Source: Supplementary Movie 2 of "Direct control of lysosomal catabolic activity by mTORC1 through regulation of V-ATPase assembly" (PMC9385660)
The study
The authors change mTORC1 activity in cultured cells, with inhibitors or by removing and returning amino acids, and examine lysosomal pH, protein breakdown and the V-ATPase. The V-ATPase is a proton pump made of a peripheral V1 part, which hydrolyses ATP, and a membrane-integral Vo part, which moves protons into the lysosome.

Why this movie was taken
It follows one V1 subunit in living cells as nutrients return. SV40 large T-immortalised mouse embryonic fibroblasts express V1B2 fused to the fluorescent protein mNeonGreen, shown here in greyscale; brighter means more tagged V1B2. No lysosome marker is shown. The cells were starved of amino acids for 1 h, then amino acids were added back at the onset of the movie. Single panel, live confocal imaging at 37 °C, 20 frames. The printed counter runs from 00 to 95, apparently in minutes (no unit is printed), so about 5 min per frame. No scale bar.

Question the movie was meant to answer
Does the distribution of V1B2 within the cells change after amino acids are returned, and if so, how and how fast?

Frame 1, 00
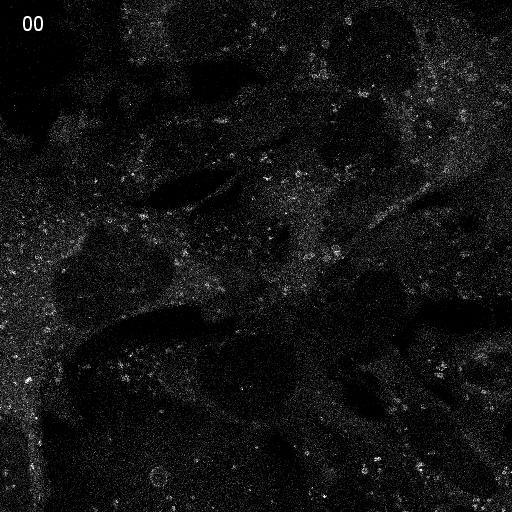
These fibroblasts are at the end of an hour without amino acids, and they hold V1B2 in two pools: a diffuse haze through the cytoplasm, and small puncta and rings scattered or clustered around the nuclei. V1B2 belongs to the ATP-hydrolysing head of the proton pump. The head can drive protons into the lysosome only when docked on membrane-bound Vo, so cells can tune acidification by reversibly joining or separating the two parts. The puncta are therefore probably lysosomes and late endosomes carrying assembled pumps, while the haze is probably mostly free V1. Some organelles resolve as hollow rings, including one large isolated vesicle, which places the subunit on the limiting membrane rather than in the lumen. Without a lysosome marker, their identity remains an inference. Nuclei appear as broad, dim ovals that largely exclude the protein, and the blackest gaps are probably cell-free spaces.

In other mammalian cells, amino acid starvation promotes V1–Vo assembly, and refeeding reverses it. Returning amino acids should also reactivate mTORC1 at the lysosome, so the experiment asks whether V1 then leaves these membranes. The puncta are modest above a noisy cytosol, and this single frame, without a fed reference, cannot show how much starvation recruited.

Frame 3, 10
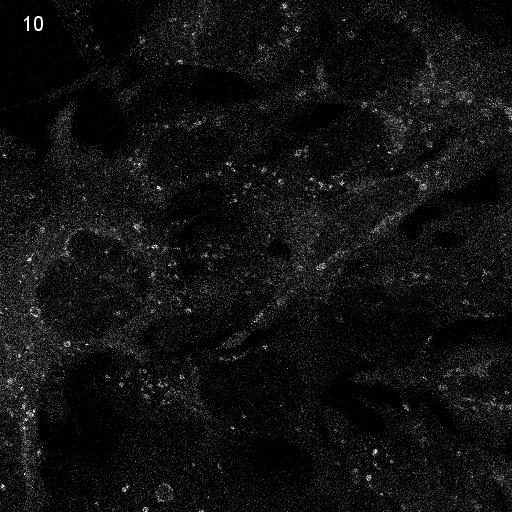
Ten minutes after amino acids return, V1B2 has not visibly left the membranes. Puncta and small rings still stand out around the nuclei, perhaps slightly more crisply in places, and the cytosolic haze has not brightened as a wholesale release of V1 would predict. In other work, mTORC1 reactivates within minutes of refeeding, so if that holds here, V1 release probably lags behind the signal, or is still too small to see above the noise.

Single organelles are poor gauges: the large isolated vesicle nearly vanishes at 05 and is ringed again at 10, so it probably moved through the focal plane rather than losing and regaining its pumps. Clusters also rearrange between frames, as expected of motile endolysosomes.

The fibroblasts themselves stay active, and the gap beneath the large lobed nucleus is largely covered by 10 as neighbouring cells spread into it. Such movement redistributes V1B2 across the field without any change in pump assembly.

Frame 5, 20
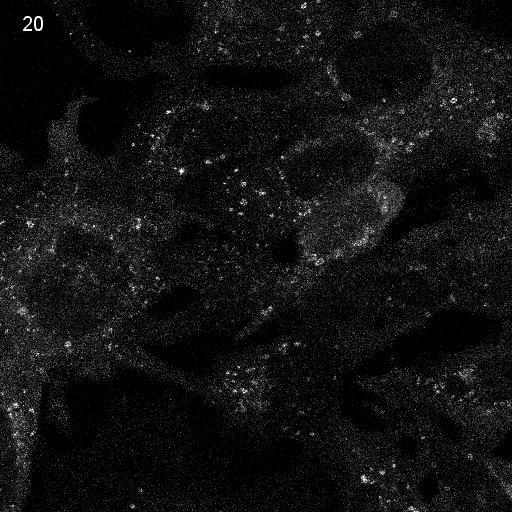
Twenty minutes after refeeding, V1B2 is still on membranes. Puncta and small rings remain distinct, including the scattered group in the central cell and a crisp ring beside the upper-right nucleus. If mTORC1 is already active again, V1 has not left these organelles in bulk. Modest release from some of them could still be hidden by noise.

The main event is a change in cell shape. The elongated fibroblast right of centre keeps its long, thin form through 15, then by 20 has drawn into a compact oval with puncta gathered along its margin. Its haze is brighter, but its neighbours' haze is not, and its puncta persist. Thicker cytoplasm filling the optical section therefore explains this better than V1 release. Actomyosin contraction probably drives it, as in tail retraction or early mitotic rounding, but one frame cannot separate these.

Below, another cluster of puncta has shifted sideways and tightened, probably through cell movement or organelle transport. The large vesicle is gone at both 15 and 20, so its fate is unclear.

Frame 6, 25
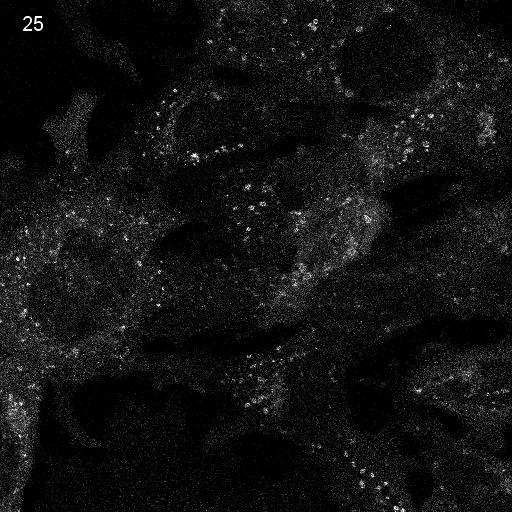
V1B2 still sits on membranes 25 minutes after refeeding. The central cell keeps its scattered rings, and puncta remain distinct around the upper-right nucleus and in its neighbours. With no marked rise in cytosolic haze or loss of puncta across cells, bulk V1 release is still not apparent, though a modest shift could be lost in the noise.

The fibroblast that had compacted by 20 is starting to loosen. Its lower end extends into a broad process, with puncta and small rings still along its margin, while its upper end stays blunt and its haze stays at least as bright as at 20. The body is therefore probably still thick, and because its puncta persist, V1 release remains a poor explanation for that brightness. The partial re-extension makes early mitotic rounding less likely than a transient contraction during migration.

Just above it, the dim oval nucleus is no longer distinct and a narrow gap has opened, so that cell has probably shifted or changed height. Puncta in the lower-right cell now form a looser chain, consistent with organelle transport or cell stretching.

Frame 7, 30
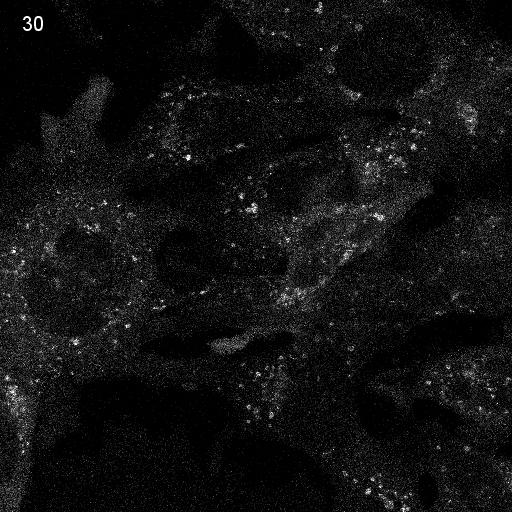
V1B2 remains on membranes half an hour after refeeding: bright puncta persist in most cells, about as many as at the start, and the cytosolic haze shows no marked shared rise, so bulk V1 release is still not apparent. In the central cell, the scattered rings have partly gathered into a tight, brighter group beside a newly distinct dim nucleus. Crowding of motile organelles, or a shift in the focal plane, explains this more simply than fresh V1 recruitment. Puncta above the re-spreading fibroblast also lie closer together, but this is not a general trend across cells.

That fibroblast continues to recover, pushing a pointed process from its upper end into the adjoining gap. Its haze eases back only slightly, so the returning shape, rather than any change in brightness, is what argues for a transient contraction. Elsewhere, a tongue of cytoplasm enters the narrow gap below it, and the upper-left protrusion lengthens. Both carry haze with few puncta, consistent with actin-driven protrusions that contain soluble V1 but largely exclude lysosomes.

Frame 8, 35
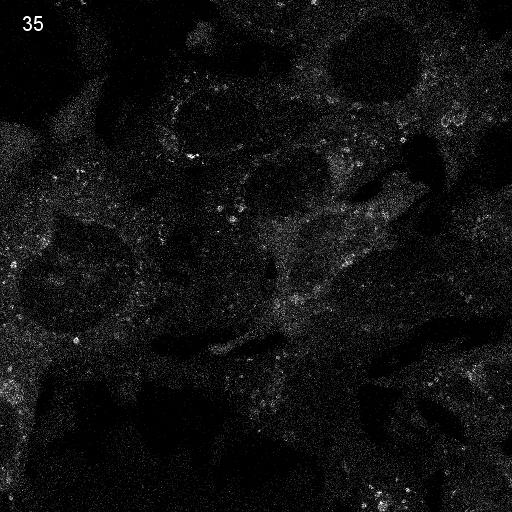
V1B2 puncta are now fainter and fewer in several cells at once, the first shared change that looks like V1 leaving membranes. The large left-hand cell loses many of its scattered puncta, the upper-middle cell keeps mainly one bright cluster, and the group above the re-spreading fibroblast dims. If this is release, it follows refeeding by about half an hour. However, several nuclei also appear broader and more sharply outlined, so a focal shift could have moved lysosomes out of the section. The haze shows no clear matching rise, and one frame cannot decide.

Loss is incomplete: two large rings resolve beside the upper-right nucleus, and the lower-right cluster stays bright, so some organelles retain V1.

The fibroblast broadens its upper process while a slit and a larger gap open between it and the cell above, probably as cell edges retract. Below, the cytoplasmic tongue has narrowed to a strand, whereas smooth, puncta-poor haze spreads at the upper-left margin, consistent with continuing protrusion.

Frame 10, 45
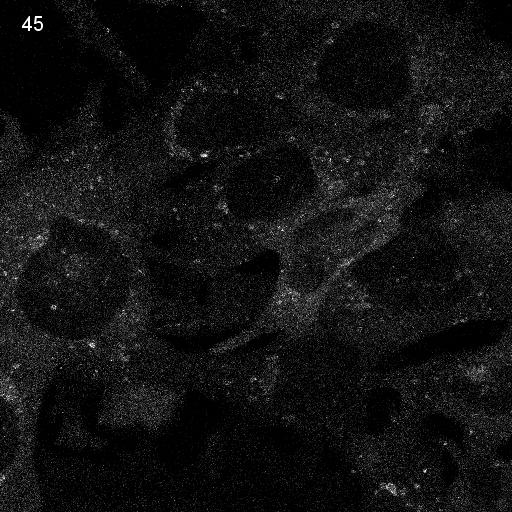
V1B2 is now shifting from membranes toward the cytosol in several cells, so the loss first suspected at 35 continues rather than reversing. The left-hand cell has few puncta left in a smooth haze that holds steady or brightens slightly. The central cell's bright group fades through 40 to faint specks, and the large rings beside the upper-right nucleus dwindle to a hazy patch. Bleaching alone should also dim the haze, and the left-hand nucleus keeps much the same outline while its surrounding puncta fade, so a focal shift is a weaker explanation, though not excluded. Probably V1 is detaching from Vo, which would reduce proton pumping.

Release is uneven: the lower-right cluster and a spot beneath the upper-middle nucleus stay bright, perhaps organelles that retain assembled pumps.

The re-spread fibroblast now abuts the cell above as the gaps between them close, while a new gap opens on its other flank. A puncta-poor sheet appears at lower left, probably a spreading lamella rich in soluble V1.

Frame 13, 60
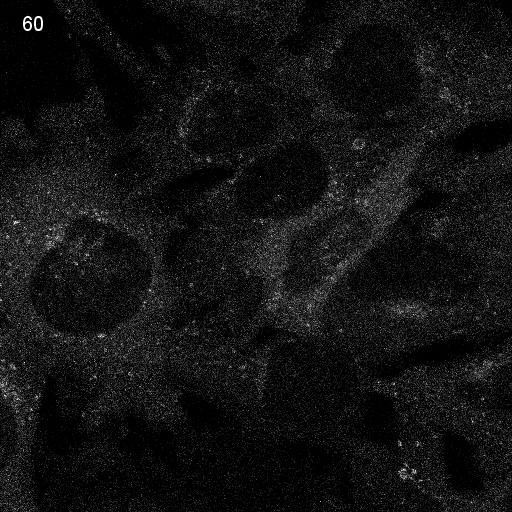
The loss of membrane-bound V1B2 is slowing an hour after refeeding. The punctate pool roughly halved between 30 and 45 but falls by only about another quarter by 60, leaving mostly smooth cytosolic haze. The beaded rim around the upper-middle nucleus persists through 55 and then fades. The re-spread fibroblast loses most of the puncta along its margin but keeps a bright, even haze. This fits a net release of V1 from Vo over tens of minutes, slower than mTORC1 signalling in other cells, where S6K phosphorylation peaks about 10 minutes after amino acids return (PMC5059141). Haze that does not dim argues against bleaching as the main cause. Released V1 should add little brightness once diluted through the cytosol, so puncta loss is the better readout, though focal drift may contribute.

Some organelles still carry V1. One ring beside the central nucleus persists from 50 to 60, and the lower-right cluster resolves into small rings, as does a group at the left-hand nucleus's lobe. The bright spot beneath the upper-middle nucleus dims at 50 and is gone by 55, so it was not a durable holdout.

Meanwhile, the lower-left lamella merges with the left-hand cell's haze, and the central gap closes as cells spread.

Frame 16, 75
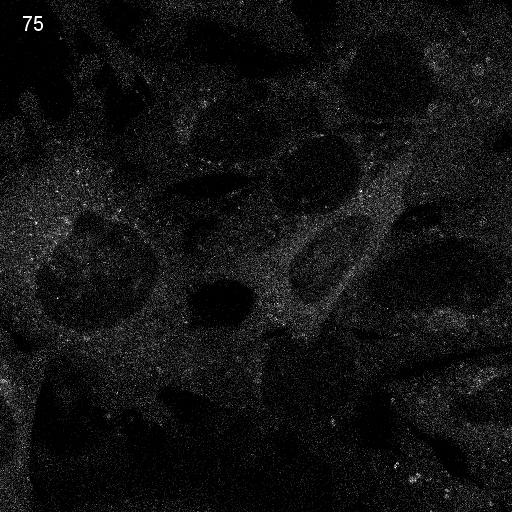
V1B2 has almost stopped leaving membranes by 75 minutes after refeeding. Its punctate pool is only slightly smaller than at 60, and the cytosolic haze holds steady, so most of the release was probably complete by about an hour. What remains is a small membrane-bound pool. The cluster at the left-hand nucleus's lobe persists, though less crisply, and the lower-right group loosens from a tight cluster of rings into separate spots with little loss of total signal, which looks like organelles spreading apart rather than shedding V1. Faint rings near the upper-right nucleus also keep V1. The re-spread fibroblast, with most of its puncta already gone, changes little.

The ring beside the central nucleus lasts to 65 and is gone at 70, which alone could mean it left the focal plane.

The cells keep remodelling: a gap opens between the left-hand cell and the re-spread fibroblast by 70 and stays, probably because thin cytoplasm retracted there, so the earlier closure was temporary. Another gap opens near the top and widens, suggesting that cell edges there are also parting. The central nucleus shifts toward its upper-right neighbour.

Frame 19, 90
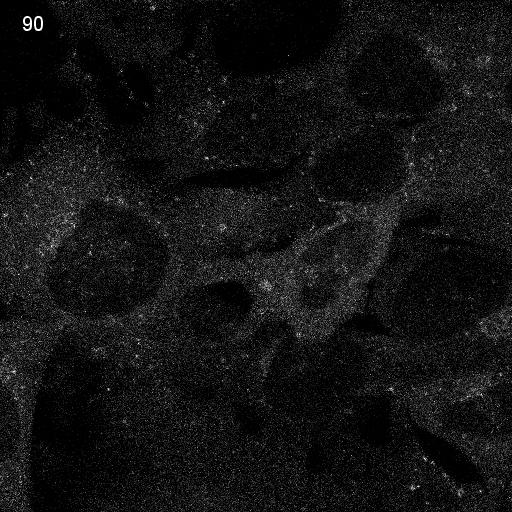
V1B2 holds a new balance: mostly cytosolic, with a small membrane-bound remainder and no clear further loss between 75 and 90. Haze still dominates, while faint puncta persist around the upper-right nucleus, in the shrunken lower-right group and at the left-hand nucleus's lobe. A bright patch beside the re-spread fibroblast's nucleus at 90 could be an organelle entering the section; one frame cannot establish reassembly. A residual pool would let some lysosomes keep pumping protons, although pH is not measured here.

That fibroblast shortens and broadens, and haze increasingly veils its nucleus, probably because the nucleus shifts relative to the focal plane. Small gaps open along its lower right flank from 80 and enlarge at 85 and 90, so its contact with the right-hand neighbour is probably weakening. At the top, a gap more than doubles in area into a large arc, mostly between 85 and 90, suggesting cell edges retracting under tension, whereas dim cytoplasm spreads into the gap on the fibroblast's other side.

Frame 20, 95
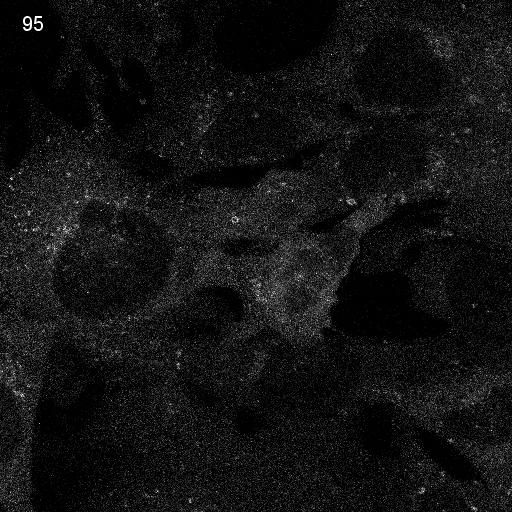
V1B2 ends the movie mostly cytosolic, with a small pool still on membranes. Two crisp rings now stand out, one in the central cell where a blurred spot lay at 90 and one beneath the nucleus to its right, so some organelles still carry V1 on their limiting membranes. Their sudden sharpness probably reflects movement into focus. The patch beside the re-spread fibroblast's nucleus has loosened into specks, which favours moving organelles over pump reassembly.

Overall, puncta loss became apparent at about 35, was half complete or more by 45 and had almost stopped by 60. That fits incomplete V1 release after refeeding. Haze that never fell makes bleaching an unlikely cause, but focal drift and the lack of a starved control or Vo marker leave release unproven.

The fast event is mechanical: within five minutes the small gaps along the fibroblast's flank become a wide opening as it and its right-hand neighbour pull apart, while the fibroblast's upper end narrows to a strand. Actomyosin contraction and lost adhesion probably drive this, rather than V1 redistribution.

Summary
Fibroblasts adjust lysosomal acidification partly by docking the ATP-hydrolysing V1 head onto membrane-bound Vo, or letting it go. In other mammalian cells, amino acid starvation reversibly favours docking, although studies disagree on whether mTORC1 carries the signal (no in PMC6053528; yes in work cited by PMC11151095). Here the starved cells began with V1B2 both in cytosolic haze and on perinuclear puncta and rings, probably lysosomes and late endosomes carrying assembled pumps. For about 30 minutes after amino acids returned, V1B2 stayed on these membranes. From about 35, puncta faded across the whole field together. The punctate signal halved between 30 and 45, had lost nearly two-thirds by 60, and then stayed level to 95, with a few rings still carrying V1B2. Cytosolic haze did not fall. This probably reflects incomplete V1 release and so reduced pumping capacity, although pH was not measured. Throughout, the cells migrated, contracted and opened and closed gaps, which moved organelles in and out of focus.

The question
Yes, V1B2's distribution changes after amino acids return: it goes from partly punctate to mostly diffuse. Bright puncta number about 150 at both 00 and 30, about 100 at 35, about 70 at 45 and 50 or fewer from 60 on. The change becomes visible after about 30 minutes, is mostly done by 45 and is nearly complete by 60. The movie answers clearly that punctate signal is lost, but only partly that V1 leaves lysosomes. Bleaching is unlikely, because haze did not dim while puncta faded. Focus is a weaker objection than it first seems: nuclei look sharper as puncta fade, but the large left-hand nucleus was just as distinct at 00, when puncta were plentiful. In the same study's torin movie, blocking mTORC1 in cells with the same tagged subunit drives the opposite shift, from nearly diffuse to strongly punctate, with falling haze. That supports mTORC1 holding V1 off membranes here. No lysosome or Vo marker and no continuously starved control is shown.

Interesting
V1B2 loss lags refeeding by about half an hour, whereas in other cells mTORC1 reaches lysosomes within 2 minutes and S6K phosphorylation peaks at about 10 (PMC5059141). A slow unbinding of V1 itself is unlikely to explain this if these cells resemble fed rat fibroblasts, where a V1 subunit exchanges on swollen endolysosomes with a half-time near 45 s (PMC11151095). A slower step that shifts the balance, such as modifying or losing an assembly factor, is a better guess. The torin response also builds over more than an hour. I am fairly sure of the lag; focus limits its precision. Imaging V1B2, a Vo subunit and an mTORC1 activity reporter together, with and without torin, would test this.

Some organelles keep V1B2 long after others lose it: the lower-right group shrinks but persists beyond 75, and isolated rings remain at 95. They may be a distinct class, such as late endosomes, or lysosomes where the release signal is weaker. I am fairly sure membranes retain V1B2, but unsure the same organelles do. Volumetric tracking with LAMP1, Rab7 and pH probes would test this.

One fibroblast compacts by 20, re-spreads, then pulls away from its neighbour by 95. Its haze brightens as it compacts and stays bright after it re-spreads, so thickness may not be the whole explanation. Refeeding may stimulate contractility, or this may be ordinary migration. I am sure of the shape change, not of a nutrient link. Starved controls and myosin inhibition would separate these.

